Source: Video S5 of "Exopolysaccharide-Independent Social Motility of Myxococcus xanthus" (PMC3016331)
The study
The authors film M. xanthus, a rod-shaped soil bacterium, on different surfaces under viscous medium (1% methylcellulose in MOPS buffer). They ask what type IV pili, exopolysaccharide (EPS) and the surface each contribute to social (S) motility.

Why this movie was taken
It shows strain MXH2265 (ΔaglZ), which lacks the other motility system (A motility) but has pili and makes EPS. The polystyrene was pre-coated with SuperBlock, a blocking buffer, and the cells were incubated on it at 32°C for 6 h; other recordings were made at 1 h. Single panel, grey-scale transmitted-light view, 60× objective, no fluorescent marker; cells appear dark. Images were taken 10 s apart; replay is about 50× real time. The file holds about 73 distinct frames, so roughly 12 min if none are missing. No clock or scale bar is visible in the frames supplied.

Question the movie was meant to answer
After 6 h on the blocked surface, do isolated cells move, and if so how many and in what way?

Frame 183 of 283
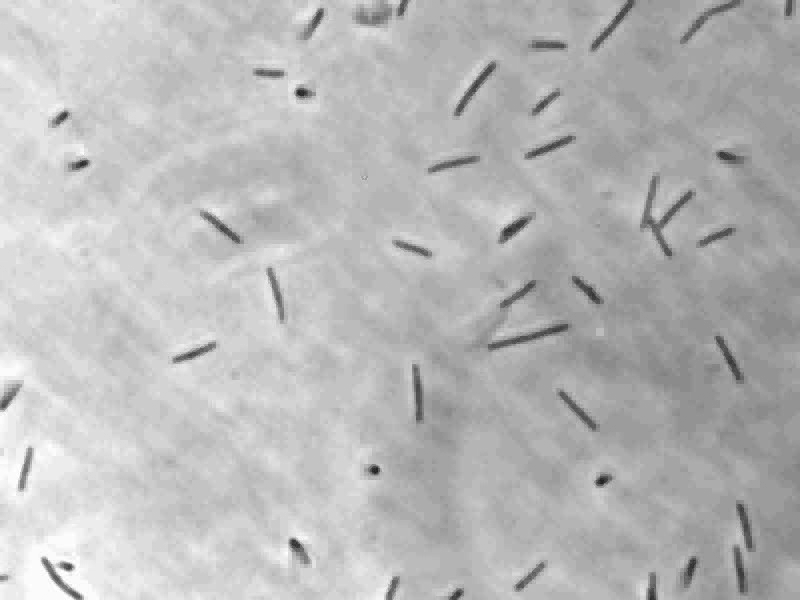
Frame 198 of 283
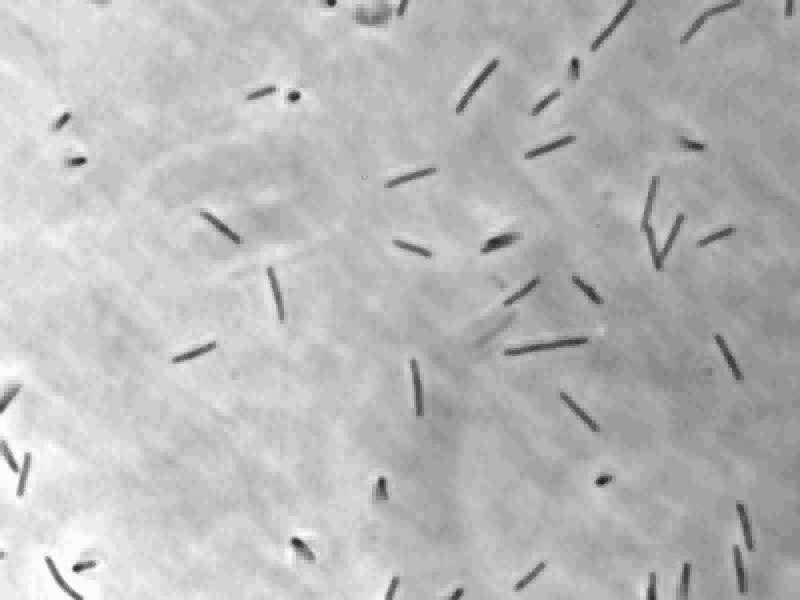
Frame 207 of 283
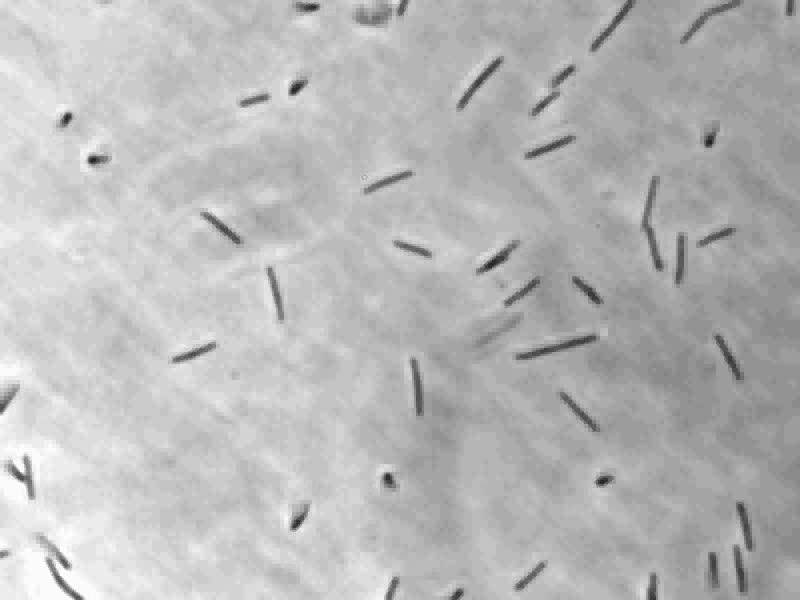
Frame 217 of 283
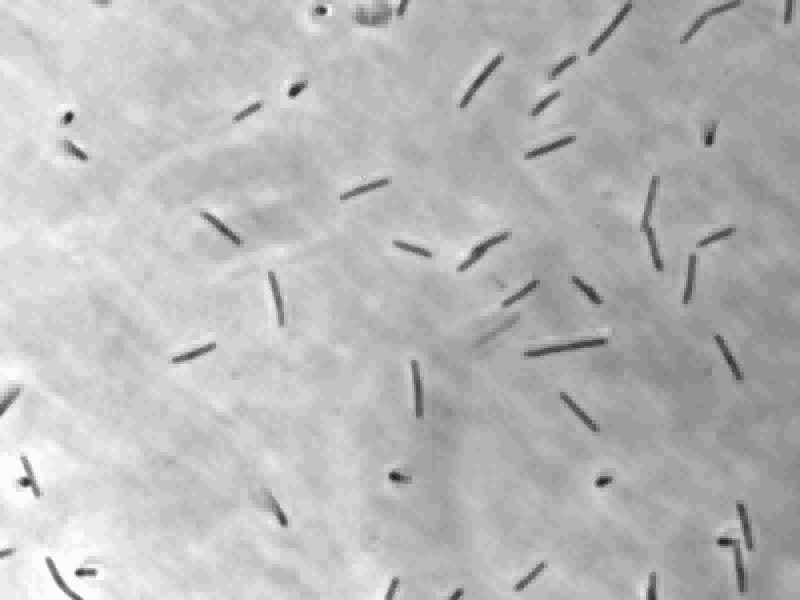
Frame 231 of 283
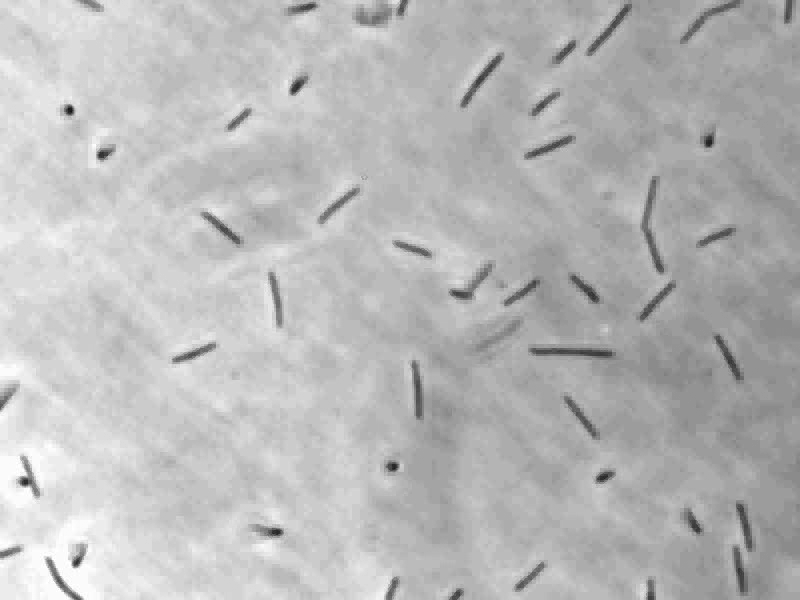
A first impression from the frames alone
A gliding cell's leading end runs along a resting neighbour to that neighbour's tip and docks there. In three encounters the leading end meets a neighbour partway along its body, follows its flank to the tip, and leaves the two cells in a narrow V. The neighbour pivots each time. This happens at frames 183-198 on the V partner, 255-279 on the long rod and 255-274 on the curved rod. The first dock lasts only seconds, while the other two persist to the end. The notes describe pushing, dragging and V formation but not this repeated route to a pole. Possible causes are steric guidance along a rod, the leading pole's pili gripping EPS on the neighbour, or the neighbour's own polar pili catching the visitor. The last would make the resting cell an active partner. The number of cases is small, and one cell supplies two of them.

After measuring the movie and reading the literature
Crawling cells slide along neighbours; docking remains unproven
In three of three contacts in one film, the front end of a crawling soil bacterium slid along another cell's side to one of its ends and the struck cell turned; whether it then docks is untested, because one slid straight off and the other two reached the end only in the last one or two images.

What cannot be settled comes first. No movie here has inert rods, pilus-minus targets or visible pili, and I made no complete count of encounters, so neither the cause nor a docking rate is tested.

What is seen: cells lacking A motility crawl with pili. The 283 frames hold 60 distinct images. In 3 of 3 named encounters, from two visiting cells, the leading end meets a neighbour's flank 31-48% along and moves to one tip. Docking is much weaker. In the first the visitor crosses the tip at 13-15 px per image and leaves. In the second the tip is reached only in the last image, in the third only in the last two. A fourth run, between two moving cells, also makes a V and slides off. So 2 of 4 slid off, 1 of 4 stayed two images, and 1 of 4 is cut off by the end of the film. The long rod was not resting either: it travelled and turned for 14 intervals before contact.

The best reading is shoving. Each visitor slides the way it was heading, although pulling by its own pili would do the same. In the first encounter the struck cell turns one way while contact is in its upper third and the other way once contact is past its middle, as a pushed lever does; turns of 13 and 18 degrees stand against a baseline of 0.4. The curved cell turns 36 degrees after 54 nearly still images and is pushed away.

Several measurements speak against pure shoving. The step into contact was longer than the one before it in 3 of 3. The third visitor turned toward its target from 50-60 px away. Early turns near the target's middle, in events 2 and 3, had the wrong sign for a lever. Two visitors slowed at contact. The first target was partly carried along, and the third pair moved together at the tip. Pili or sticky EPS may therefore share in it; I give shoving 0.65.

Elsewhere, an EPS-minus strain, with A motility, forms and leaves Vs; one tracked pair slides along flanks; one tip contact lasts but was reached end-on. The complete sequence appears in 0 of 5 movies opened, two of them hardly inspected.

The source cites this movie only for the share of moving cells; Figures 4 and 6 were viewed, Figure 1 was not. Pair-collision mechanics of gliding M. xanthus are published. What remains is a small example of that in pilus-driven cells.

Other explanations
1. Leading-pole pili grip EPS on the neighbour: about 0.22. For: points (a), (b), (d), (e); the source says TFP bind an adjacent cell's EPS. Against: targets are pushed away in events 2 and 3; the turn reversal in event 1; EPS-minus cells also make Vs, but that strain has A motility.
2. Neighbour's own polar pili catch the visitor: about 0.07. For: (a), (b), joint motion at the tip in event 3. Against: in event 1 the visitor passes the tip at unchanged speed; near pass without capture.
3. Chance, with the target moving by itself: about 0.04. For: the long rod in event 2 was already moving. Against: quiet baselines in events 1 and 3.
4. Codec artefact or overlap at different heights: about 0.02. Against: target motion starts with contact and far exceeds baseline in events 1 and 3.

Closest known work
PMC4014417 (opened, passages): nearest. Isolated M. xanthus pair collisions, measured and modelled, with orientation change against collision position and angle. Same: mechanics of pair contact. Differs: gliding by A motility, outcome is cell turning, no tip route in the passages read.
PMC4550276 (opened, passages): head-to-side collisions align pairs mechanically; aligned cells going opposite ways separate. Differs: simulated gliding cells.
PMC4731782 (opened, passages): single-cell TFP motility in methylcellulose, aimed at excluding neighbours' influence. Same assay, no contacts treated in what I read.
Left as new: only that such sliding contact is seen here in pilus-driven cells lacking A motility, three times in one movie.

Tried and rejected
First fit script gave no output, rewritten. First long-rod fit locked on the wrong cells, discarded and refitted backwards from frame 241. I withdrew my earlier statement that nothing speeds up before contact: the step into contact is longer in 3 of 3. The near pass at 13-21 px is kept only as evidence against capture at a distance. No complete encounter count, hence no docking rate. Fit error during contact was not estimated. Lengths are in pixels, as there is no scale bar.

